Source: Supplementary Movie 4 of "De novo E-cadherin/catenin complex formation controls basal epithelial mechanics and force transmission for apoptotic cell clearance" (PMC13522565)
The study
The authors film the surface epithelium of living early zebrafish embryos (the enveloping layer, EVL), which was already known to take up and clear apoptotic cells, and ask what part cell-cell adhesion proteins play in this clearance.

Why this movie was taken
It is part of the basic description of where E-cadherin is in epithelial cells that meet and take up apoptotic targets. E-cadherin is tagged with YFP at its own gene (knock-in cdh1-YFP line); no knock-down or drug is mentioned for this movie. Apoptotic cells (Bax+) were made by expressing the pro-apoptotic protein Bax together with the membrane marker Lyn-tdTomato; the methods suggest they were transplanted from wild-type donor embryos. Confocal fluorescence. Left panel: overlay, E-cadherin-YFP in cyan and Bax+ material in red. Right panel: same field in grey, apparently E-cadherin-YFP alone. The printed clock runs from 0.00 to 36.72 min. A scale bar is shown; its length is not stated in the text available. The first frame carries a title text over the image.

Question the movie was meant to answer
Where is E-cadherin in the epithelial cells when apoptotic material is present, and does its distribution change over time?

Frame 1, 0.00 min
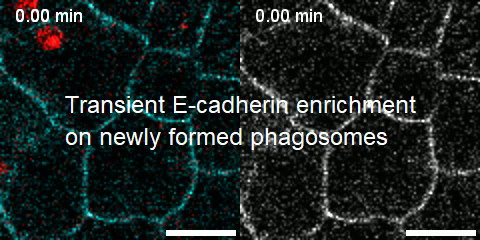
The enveloping layer is a one-cell-thick epithelium that seals the early zebrafish embryo and also works as its phagocyte before professional immune cells exist. Its cells are held together by E-cadherin, whose extracellular domains bind those of neighbouring cells and whose tail connects through catenins to cortical actin. In earlier work, these cells recognised phosphatidylserine exposed on dying cells and used actin-driven phagocytic cups to enclose them. Because a phagosome is made from plasma membrane, it could carry surface E-cadherin inward with it. The knock-in reports E-cadherin made from its own gene, so the movie can test whether the protein stays at junctions or also marks the uptake site, and for how long; the authors' title proposes a brief enrichment on new phagosomes.

At this moment E-cadherin is mostly junctional, outlining the polygonal cells in nearly continuous lines, with only weak, grainy signal across the cell interiors. A compact Bax+ body, brighter on one side, lies within the outline of a large epithelial cell, with more apoptotic material nearby. No clear E-cadherin rim surrounds that body. It could be already engulfed with E-cadherin gone or never recruited, or still outside, pressed against the cell's inner face; one optical plane cannot separate these.

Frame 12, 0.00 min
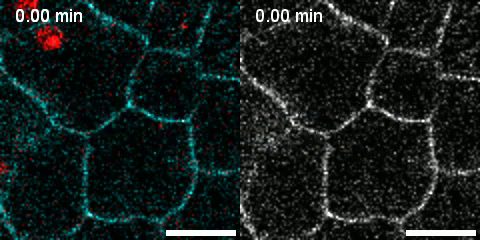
The epithelium has not changed, because the clock still reads 0.00 min and only the title has gone. This is therefore the same starting state, now seen in full.

The uncovered junctions show that E-cadherin runs almost unbroken around the central cells and is somewhat brighter at some corners where three cells meet. At those corners several membranes converge, so the extra signal need not mean stronger adhesion. The central cell holds no obvious Bax+ body and no E-cadherin ring, which makes it a useful baseline for any ring that forms later.

One neighbour, beside the central cell, has a hazier patch of E-cadherin away from its border. This could be protein in endocytic or secretory vesicles, or a stretch of surface membrane grazed by the optical plane. No Bax+ material sits clearly within the patch, so it cannot yet be called a phagosome.

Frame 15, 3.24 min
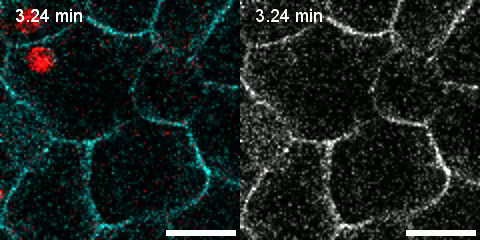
The large cell and the Bax+ body within its outline stay together as the sheet shifts and its outlines change. A junction now comes into view between this body and the second Bax+ target, placing the second beyond the large cell's border, probably under or in a neighbour. The body becomes more evenly bright and rounder, perhaps because it rotates or is cut at a different level. It still has no continuous E-cadherin rim; the line beside it belongs to the cell border, so it is not evidence of recruitment.

Several junctions around the small neighbour and along the central cell's far edge fade or broaden while others sharpen. Such patchy change over about three minutes fits a curved, moving epithelium crossing the optical plane better than loss of adhesion.

One correction: the hazy E-cadherin patch appears to fill a separate cell, since a junction now bounds it. That favours grazed surface membrane, though vesicular E-cadherin remains possible.

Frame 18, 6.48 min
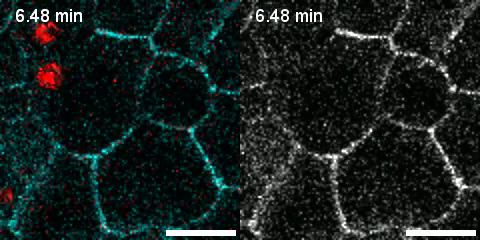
The Bax+ body keeps travelling with the large epithelial cell, as expected of a target held inside it or pressed against it, and it still shows no E-cadherin rim. Its Lyn-tdTomato signal separates again into a bright core and a thinner, incomplete shell, so its more even look at 3.24 min was probably rotation or a different cut, not lasting compaction. The shell is the dying cell's own membrane marker and does not outline a host phagosome.

The junction between the two Bax+ bodies fades, along with much of the large cell's border on that side, while E-cadherin sharpens around the small neighbour. Opposite changes on two sides suggest that the sheet is tilting through the optical plane. Local removal of junctional E-cadherin beside the targets remains possible, but no matching E-cadherin appears on the body. The second Bax+ body comes more fully into view; with the border gone, its host cell can no longer be confirmed.

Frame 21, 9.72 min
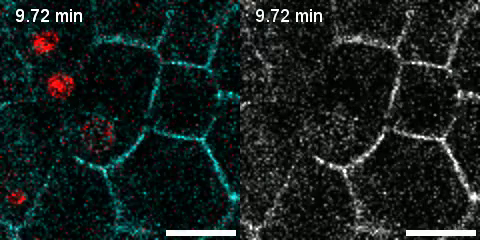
A third Bax+ target comes into the plane inside the large epithelial cell's outline, close to its border with the central cell, and E-cadherin appears with it. The target is absent at 6.48 min, faint about a minute later, and then widens into a dim, broken Lyn-tdTomato shell. It grows in place and does not slide in from the side, so it probably arrives from depth: either the cell draws it upward in a phagocytic cup, or the shifting sheet brings it into the plane. Its weak, partly filled shell, unlike the two bright bodies, suggests that only its cap is cut so far.

E-cadherin forms a grainy disc over this target from 7.56 min. By 9.72 min it is about three times as strong along the target's edge as in the clear part of the cell's interior, and it is raised almost all the way round. Membrane of the epithelial cell pressed over the target's cap would look like this, so this is a good candidate for E-cadherin at an uptake site, although surface membrane grazed by the plane could add to it. The older body shows nothing comparable. The small neighbour's border with the large cell sharpens as its far side breaks up, again favouring tilt over adhesion loss.

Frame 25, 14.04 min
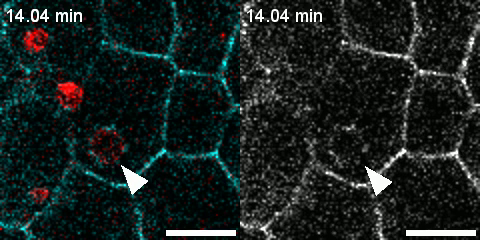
The large epithelial cell now holds a patchy ring of E-cadherin around the third Bax+ target, the strongest sign so far that the protein marks an uptake site. As the target's Lyn-tdTomato signal opens from a filled disc into a round shell with a dim centre, E-cadherin opens with it. At 12.96 min the ring is nearly three times as strong as the cell's interior and is raised in every direction; by 14.04 min its centre has fallen to interior level, while a short bar and weaker patches cover most of the rim. The ring peaks slightly outside the Lyn-tdTomato shell, so it probably lies in the epithelial cell's own membrane, wrapped around the corpse. The authors' arrowhead marks this target.

A flat stretch of grazed surface membrane would not hollow out in step with the target. A late cup and a young, closed phagosome both remain possible, because one plane cannot show closure. Another movie of this study shows E-cadherin rimming a target at a phagocytic cup in the same way, only more strongly.

The nearby junction stays bright, giving no sign that E-cadherin is being stripped from it; the source could be non-junctional surface membrane or vesicles. The older, brighter body has only faint, uneven E-cadherin at its edge, perhaps because it is at a later stage.

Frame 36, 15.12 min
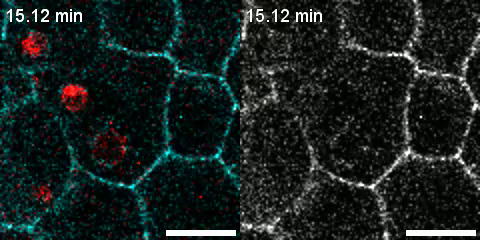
The large epithelial cell keeps its E-cadherin ring around the third target, but the ring is now weaker and more broken. Averaged round the rim, E-cadherin is about a quarter below its level at 12.96 min, yet still twice that of the cell's interior, with a clearly empty centre. The short bar on the far rim fades, while patches remain along the edge facing the nearby junction and at the sides. General bleaching does not explain the decline, because the large cell's junctions are as bright or sharper over the same minute. E-cadherin may be starting to leave a young phagosome or gathering into patches along its membrane. The Lyn-tdTomato shell also becomes patchier, so a slightly different cut through the target could account for part of the change.

The large cell's border reappears toward the older body, and a bent junction emerges between the two bright bodies. Their return argues that the earlier fading there was a focus effect, not removal of E-cadherin from adhesions. The older body still has no comparable rim.

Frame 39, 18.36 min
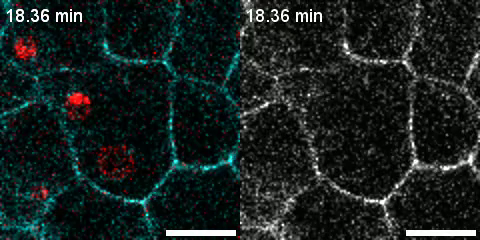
The third target loses its E-cadherin ring while it stays inside the large epithelial cell. The rim still carries about twice the interior level at 16.20 and 17.28 min, concentrated in a few patches, the clearest facing the small neighbour. By 18.36 min it has fallen to the level of the cell's interior, with only a faint smudge left on that side. The drop takes about a minute, after E-cadherin had been visible around the target for roughly ten. Over the same minute the Lyn-tdTomato shell becomes grainier but neither dims nor shrinks, and the cell's junctions stay bright. The loss is therefore selective for E-cadherin on this membrane. Sorting back to the cell surface or into endosomes after engulfment would do this; a shifted cut is less likely, because it should also have weakened the corpse's shell.

The large cell's border now comes back into view in a faint arc beyond the older body, placing that body within its outline and the second body outside, as I proposed at 3.24 min. The small neighbour's border with the large cell dims and then sharpens while its other borders blur, again suggesting tilt. Junctional E-cadherin is therefore largely maintained.

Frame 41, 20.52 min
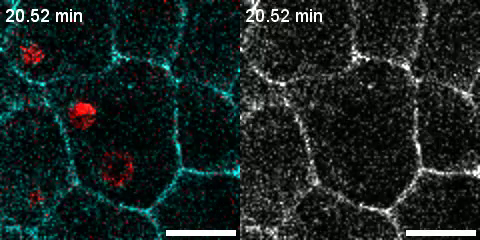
The large epithelial cell now holds two Bax+ bodies within a nearly closed E-cadherin outline, and the third target stays without the ring it carried until 17.28 min. Its Lyn-tdTomato shell resolves by 19.44 min into a thin ring with a dim centre, then becomes patchier and brighter on one side while staying roughly the same size. The plane therefore passes near the target's middle, the same view in which E-cadherin had followed the shell, yet E-cadherin along it is now no higher than in the surrounding cytoplasm. This makes real removal of E-cadherin a better explanation than a shifted cut, and the corpse's membrane seems largely intact, so its breakdown is not the cause.

The border toward the second body fills in from corner to corner by 20.52 min, leaving that body in the adjacent cell's outline and supporting the earlier assignment. A small E-cadherin spot appears inside the large cell near this border, away from any target. It is probably a trafficking vesicle, close to where a smudge lay at 18.36 min, but continuity is unproven.

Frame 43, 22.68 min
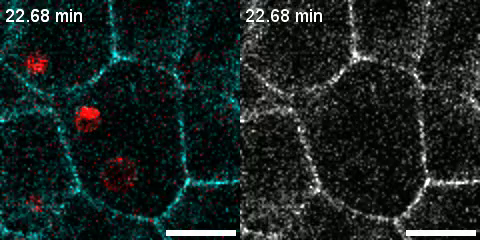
The large epithelial cell keeps both Bax+ bodies within its outline and E-cadherin does not return to the third target, about five minutes after its ring was last seen. That target's Lyn-tdTomato shell thins by 21.60 min, then returns as a more evenly filled, grainy disc of about the same size. A cut nearer its cap would do this; nothing shows the corpse membrane breaking down. The older body keeps its bright core and dimmer remainder, so its contents are still unevenly arranged.

The cell's border with the cell holding the second body bows and strengthens near one corner, while E-cadherin fades at the next corner along and becomes beaded on the adjoining side. On the side near the older body, the short contact that the large cell makes with a third neighbour shortens and blurs. These mixed changes fit a shifting sheet, although a small junctional rearrangement may be starting there. The small E-cadherin spot is gone by 21.60 min: a mobile vesicle would leave the plane this way, but noise cannot be excluded, so my earlier vesicle reading is weaker.

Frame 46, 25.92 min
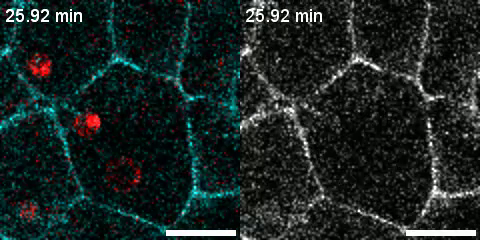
The large epithelial cell's outline becomes more angular as its bowed borders straighten, most quickly by 23.76 min and fully by 24.84 min. Rising tension in the actomyosin cortex coupled to E-cadherin would pull junctions taut this way, but an optical plane moving toward the apical junctions from the more rounded sides below could look similar. The short contact with the third neighbour, on the older body's side, continues to shrink, so four cells now nearly meet there. On the opposite side, a junction between two neighbours appears faintly at 23.76 min and ends as a short stub at 25.92 min; it need not mean neighbour exchange.

The older body's bright core moves steadily from one side toward the central-to-far side of the host cell. This supports the body turning, as a loosely held or engulfed corpse could, better than unrelated cuts. The third target reopens into a thin, broken Lyn-tdTomato shell of similar size, so its corpse membrane has not visibly collapsed. E-cadherin does not return to it, and the older body has no clear rim. A small, dim Bax+ fragment in a neighbour lies near broad E-cadherin haze, too diffuse to call recruitment.

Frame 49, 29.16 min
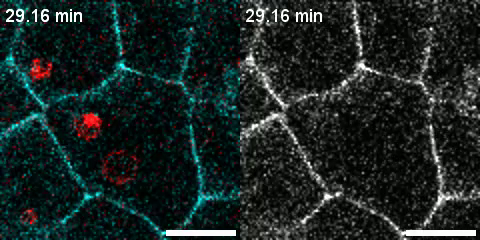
The large epithelial cell keeps both Bax+ bodies without E-cadherin returning to the third target. That target's Lyn-tdTomato shell becomes a thin, nearly complete circle by 28.08 min, yet E-cadherin does not follow it, a clear contrast with the ring last seen about 11 minutes earlier. Its size is unchanged, so the corpse shows no sign of collapse. A faint E-cadherin smudge beside the older body at 27.00 min is gone a minute later, too brief to count as recruitment. That body's core swings back toward its earlier side, so the body rocks and does not simply keep turning one way. The two bodies come closer, their separation falling by about a sixth.

In the neighbour, the dim fragment resolves into a small ring as the E-cadherin haze there gives way to a sharp junction, making grazed membrane the likelier source of that haze.

The short contact on the older body's side has closed almost to a point by 28.08 min, where four cells meet at one bright E-cadherin spot. The border with the cell holding the second body becomes continuous and bows into the large cell, while other borders narrow and straighten. This weakens my suggestion of rising tension at 25.92 min; uneven cortical tension or a changing cut could explain it. The earlier stub lengthens into a junction, then fades, so it was probably only partly in plane.

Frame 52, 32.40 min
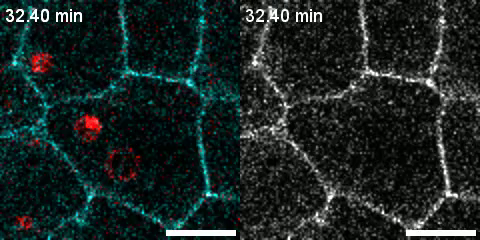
The large epithelial cell still holds both Bax+ bodies without an E-cadherin ring, so the protein remains essentially junctional about 15 minutes after the third target's ring was last seen. The third target's Lyn-tdTomato shell turns into a grainy disc at 30.24 min, then reopens as a broken ring of the same size. That reversal fits a shifting cut, and the corpse still shows no collapse. The older body's core shifts slightly at first and then stays on one side, so its rocking has slowed or stopped.

Beyond the large cell's far side, an E-cadherin haze gives way to a faint junction between two neighbours by 31.32 min, favouring obliquely cut lateral membrane over vesicles as its source.

On the opposite side, the two nearly merged corners move apart again, mostly in the last minute, lengthening the short contact between them. The same two cells share it as before it closed, so neighbours have not been exchanged. The junction may have contracted and re-extended, but borders there blur simultaneously, so a deeper or tilted cut is equally plausible. The E-cadherin brightening alternates between corners, arguing against lasting reinforcement at either.

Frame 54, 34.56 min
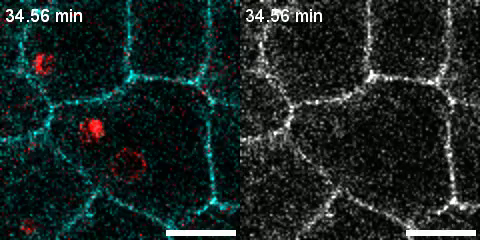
The large epithelial cell keeps both Bax+ bodies and still places no E-cadherin ring around either. The bodies drift with the cell's borders and hold their spacing, so the cell carries them passively with no sign of transport or fusion between them. The third target's Lyn-tdTomato shell fills in and then reopens as a nearly complete ring of unchanged size. About 17 minutes after its E-cadherin ring was last seen, that shell gives another clear test, and its corpse membrane shows no collapse. The older body's core looks more spread at 33.48 min but returns to the same side, so there is still no clear sign of renewed turning.

The short contact between the two corners that moved apart is now a sharp E-cadherin line of similar length. It is therefore a real junction and not just blur, although whether it grew or was merely revealed remains open. The border facing the cell with the second body sharpens while the adjoining border below that short contact dims. Such opposite changes again favour tilt over net loss of adhesion.

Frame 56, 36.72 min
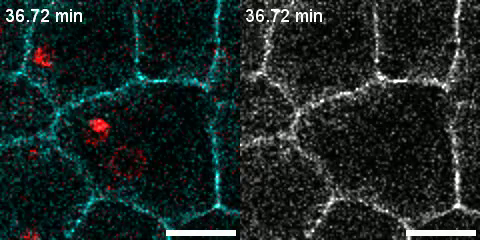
The large epithelial cell ends the movie still holding both Bax+ bodies, with E-cadherin in its junctions and no ring around either target. The third target's Lyn-tdTomato shell is nearly complete at 35.64 min without an E-cadherin rim, then becomes dim and broken at about the same size, so the corpse shows no collapse. The older body's core tightens and moves to its upper edge, leaving a dimmer remainder below; its contents may have turned slightly, or the cut changed. The two bodies come closer again, by about a tenth in two minutes.

Away from the targets, the short contact that reopened on the older body's side persists as a bright E-cadherin line. The border facing the second body thins and then returns within the same two minutes, so focus is likelier than adhesion loss.

Overall, this movie shows maintained junctional E-cadherin plus a patchy ring around one target that lasted about ten minutes and then disappeared within about a minute, while the corpse's own membrane signal stayed. That supports transient enrichment on a forming or newly formed phagosome; closure itself was not seen.

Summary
The enveloping layer seals the early zebrafish embryo and also clears dying cells. E-cadherin joins its cells and could enter phagosomes along with surface membrane. From 0.00 min E-cadherin outlined the cells, and one large cell held a bright Bax+ body within its outline. From 7.56 min a third Bax+ target came into the plane in that cell, covered by a disc of E-cadherin. As the target's Lyn-tdTomato shell opened into a circle, E-cadherin opened into a patchy ring just outside it, strongest near 12.96 min at nearly three times the level of the cell's interior. The ring weakened and broke up but stayed at about twice that level until 17.28 min, then fell to interior level by 18.36 min. Afterwards the target repeatedly showed a nearly complete Lyn-tdTomato shell (19.44, 28.08–29.16 and 35.64 min) without E-cadherin. Both bodies stayed within the cell to 36.72 min, with no visible collapse of the third. Junctions faded and returned patchily, probably because the sheet tilted through the plane, so adhesion seems largely maintained. One short contact of the large cell closed almost to a four-cell corner by 28.08 min and reopened between the same cells.

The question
Largely answered. E-cadherin was mainly junctional throughout, with weak, grainy interior signal. Its distribution changed at one target: a ring visible for roughly ten minutes, lost within about a minute while the corpse's membrane marker and the cell's junctions kept their brightness. Its place just outside the corpse's shell suggests the epithelial cell's own membrane, which agrees with the authors' transient enrichment on new phagosomes. Limits remain: the ring was patchy and grainy, it is one event, the target entered from depth so the start of recruitment was not seen, and one plane cannot show cup closure. The movie therefore does not time the loss relative to engulfment. The older body had only faint, uneven E-cadherin at its edge and its uptake was not seen.

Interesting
First, E-cadherin leaves the third target within about a minute, while the corpse keeps its size for nearly 20 minutes more. The phagosome may sort E-cadherin back to the surface or into endosomes before digestion begins; degradation is another possibility. Confidence is moderate to high that it leaves, low in the route. Rab5, Rab11 and Rab7 reporters, with an outside-only dye to mark closure, would distinguish these.

Second, the two bodies in the large cell come closer, their separation falling by roughly a third between 18.36 and 36.72 min, mostly between 25.92 and 29.16 min and again at the end. The cell may gather phagosomes, or its changing shape may bring them together. Confidence in the approach is moderate, in transport low. Volumetric tracking with microtubule or dynein inhibition would test this.

Third, the older body's bright core swings one way from 22.68 to 25.92 min and back by 29.16 min. The corpse may rock within a loose phagosome, its contents may rearrange, or the cut may tilt. Confidence is moderate that the core moves, low in the cause. Fast z-stacks with a phagosome membrane marker would help.

